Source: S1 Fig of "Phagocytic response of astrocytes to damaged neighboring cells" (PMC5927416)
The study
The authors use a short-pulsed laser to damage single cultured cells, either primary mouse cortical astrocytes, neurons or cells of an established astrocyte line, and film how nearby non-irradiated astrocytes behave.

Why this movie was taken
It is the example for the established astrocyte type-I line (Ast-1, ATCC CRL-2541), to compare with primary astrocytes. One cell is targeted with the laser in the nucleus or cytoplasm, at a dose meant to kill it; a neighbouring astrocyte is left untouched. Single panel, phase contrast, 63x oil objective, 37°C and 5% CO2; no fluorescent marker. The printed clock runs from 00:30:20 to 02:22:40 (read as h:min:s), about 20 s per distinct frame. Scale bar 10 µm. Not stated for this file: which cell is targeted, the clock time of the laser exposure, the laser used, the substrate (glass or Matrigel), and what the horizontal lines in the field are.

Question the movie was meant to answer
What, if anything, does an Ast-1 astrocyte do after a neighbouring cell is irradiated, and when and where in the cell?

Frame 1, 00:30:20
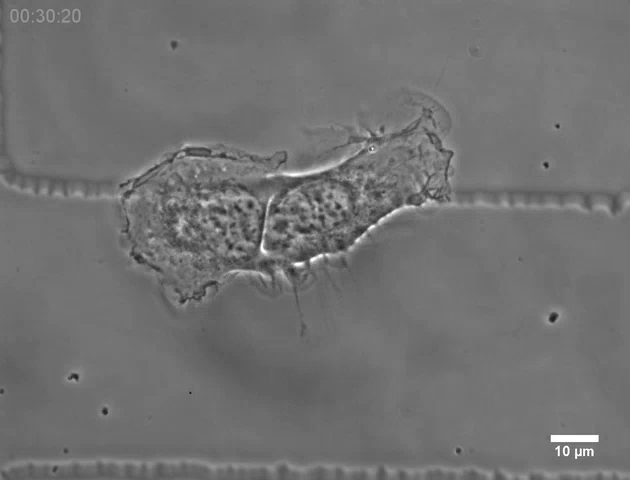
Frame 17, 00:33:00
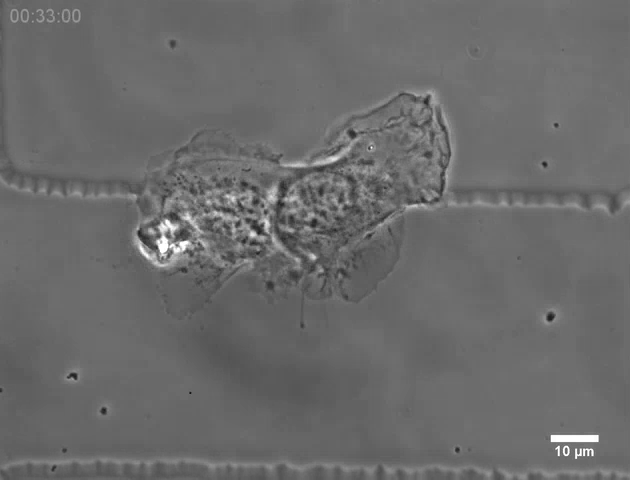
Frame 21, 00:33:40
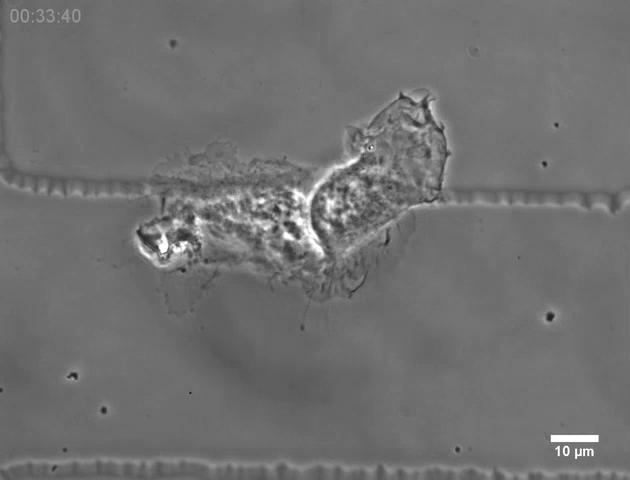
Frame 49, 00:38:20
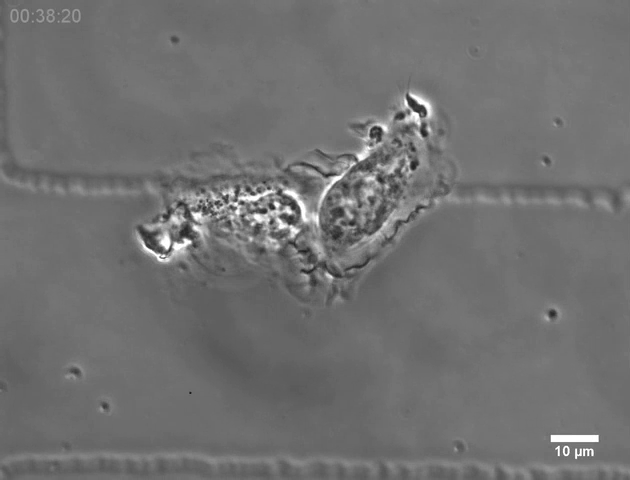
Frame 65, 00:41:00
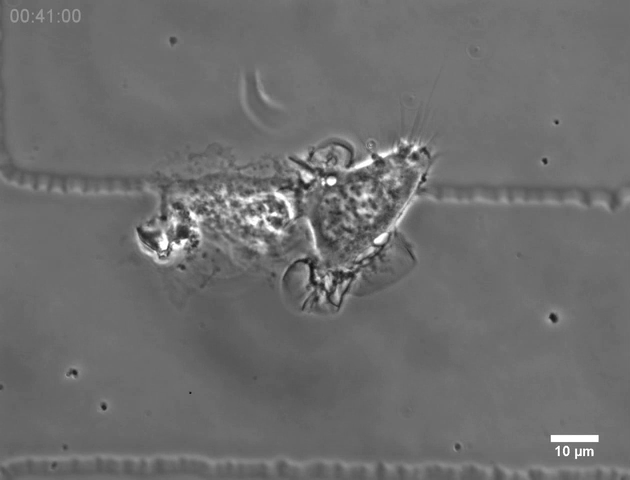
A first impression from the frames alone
Cell shortening within 40 s of visible injury, faster in the first 20 s. Seen: the contact edge and nucleus of the survivor move about 7 µm away from the injured cell in 40 s while its far margin is nearly fixed, and its growing lower lamella collapses. Inference: loss of a shared load allows elastic recoil, while a rapid calcium or ATP response may add contraction. The corpse body appears to stretch with it, so the junction may outlive the target's metabolism. This is the best-timed candidate response.

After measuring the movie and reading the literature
Surviving astrocyte shortens, dragging its dead partner
In one filmed pair of attached astrocyte-line cells (1 of 1), the survivor shortened by about a quarter within about 80 seconds of its partner being laser-damaged and drew the still-attached corpse along with it, which looks like release of a shared tension although no force was measured.

This rests on one pair (1 of 1), and its cause is untested: no force, calcium, myosin or junction marker was recorded.

Two Ast-1 cells lie end to end, joined by a straight contact. In frames 7-15 they are still: texture moves 0-1 pixel per 20 s. Between frames 15 and 17 a bright scar appears at the left cell's outer pole, 21 µm from the contact, the site marked as the laser target in Fig 2B.

The contact then moves into the survivor: about 3 µm by the first injured frame, then 5.3, 2.3 and 1.1 µm per 20 s. Corpse texture moves alike. The survivor's far margin hardly moves, so it shortens by about 27% while the corpse lengthens by about 37% from a fixed scar. Drift is at most half a pixel. These are the two largest of 337 intervals by block tracking, though the first has only 15 usable blocks. The first reader's 7 µm in 40 s is right for the contact; the nucleus centre moved about 3 µm and was not faster first.

What drives it? A contracting corpse would pull the contact the other way. A swelling corpse could push it; against that, in frames 33-55 the corpse moves back toward its scar, finally by 9-16 pixels, while the survivor's nucleus moves away. A stretched object does this when its end loosens. So the simplest account is a shared load: the left anchor was lost and the survivor shortened, dragging the corpse through a connection that lasted nearly five minutes. I give this 55%. Against it, the contact and nucleus steps rise before they fall, which also suits an active, perhaps calcium-driven, contraction; neighbours of lysed Ast1 cells do show calcium transients. The shot time is unknown within 20 s.

The large shift repeats in 0 of 5 other movies. Only S3 has broad contact with the target; there 2 of 2 contacts step about 1 µm away at the shot, one later returning.

The paper prints the 0 and 2 minute images without comment on the shift. Its Discussion suggests that the target's retraction pulls on the responder; here the movement is opposite. The nearest paper opened has a laser-targeted osteoblast contracting and straining its neighbours. What is left as new is the direction, in one pair: a new case of a known kind. Sub-second filming with a logged pulse, traction measurement, myosin inhibition and unirradiated pairs would decide it.

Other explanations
1) Triggered contraction of the survivor by calcium or ATP (about 0.27 as main cause). For: neighbours of photolysed Ast1 cells show calcium transients (PMC9364045); contact and nucleus steps rise before they fall; lamella folding and ruffles follow. Against: survivor texture already moves 4-7 px by the first injured frame, with no resolvable lag; 20 s sampling cannot exclude a few seconds.
2) Corpse swelling or cavitation pushes the contact (about 0.12). For: target area expands slightly at the shot in S3; corpse contrast changes. Against: later spring-back of the corpse. Corpse width was not measured, so this is not excluded.
3) Contraction of the dying cell (about 0.02): it would pull the contact toward the scar; the contact moves the other way.
4) Drift, focus or splice (under 0.02): drift at most 0.5 px, clock continuous.
5) Spontaneous retraction coinciding with the shot (about 0.02): a spontaneous snap at 497-505 exists but is smaller by the same measure.

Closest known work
Nearest opened: PMC2324012 (passages). Laser targeting of one osteoblast makes the TARGET contract in nearly all cases (n = 11) and strains neighbours by about 20%. Same: laser on one cell strains attached cells. Differs: there the target is alive and contracts; here the survivor shortens and the target is stretched.
PMC5927416 (opened, source): prints the shift in Fig 2B without comment; suggests the reverse pull.
PMC9364045 (opened, passages): same Ast1 line, calcium changes in neighbours within seconds; no shape or force reading in the passages read.
PMC7481337 (abstract only): calcium in astrocytes near laser-killed cells; the most relevant unopened paper.
PMC10366990 (abstract only): cutting a tissue under tension gives recoil; the general principle.
PMC7771078 (abstract only): calcium after laser killing of one heart cell in a cluster.
Left as new, after five keyword searches: one case of an isolated pair in which the survivor shortens and draws out a still-joined corpse. The searches are too narrow to claim it is unreported.

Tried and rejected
Drift and splicing as the cause; one featureless background patch gave erratic drift and was discarded. Automatic nucleus tracking in 17-19 was poor (r 0.42-0.59 for most nuclear points) because phase contrast changed, so contact position and corpse texture carry the measurement. Swelling was tested only through later spring-back, not by corpse width. S3 tested for the same effect: small only. That shifts of this size are common was tested in 337 intervals and not upheld. No unirradiated pair was available.

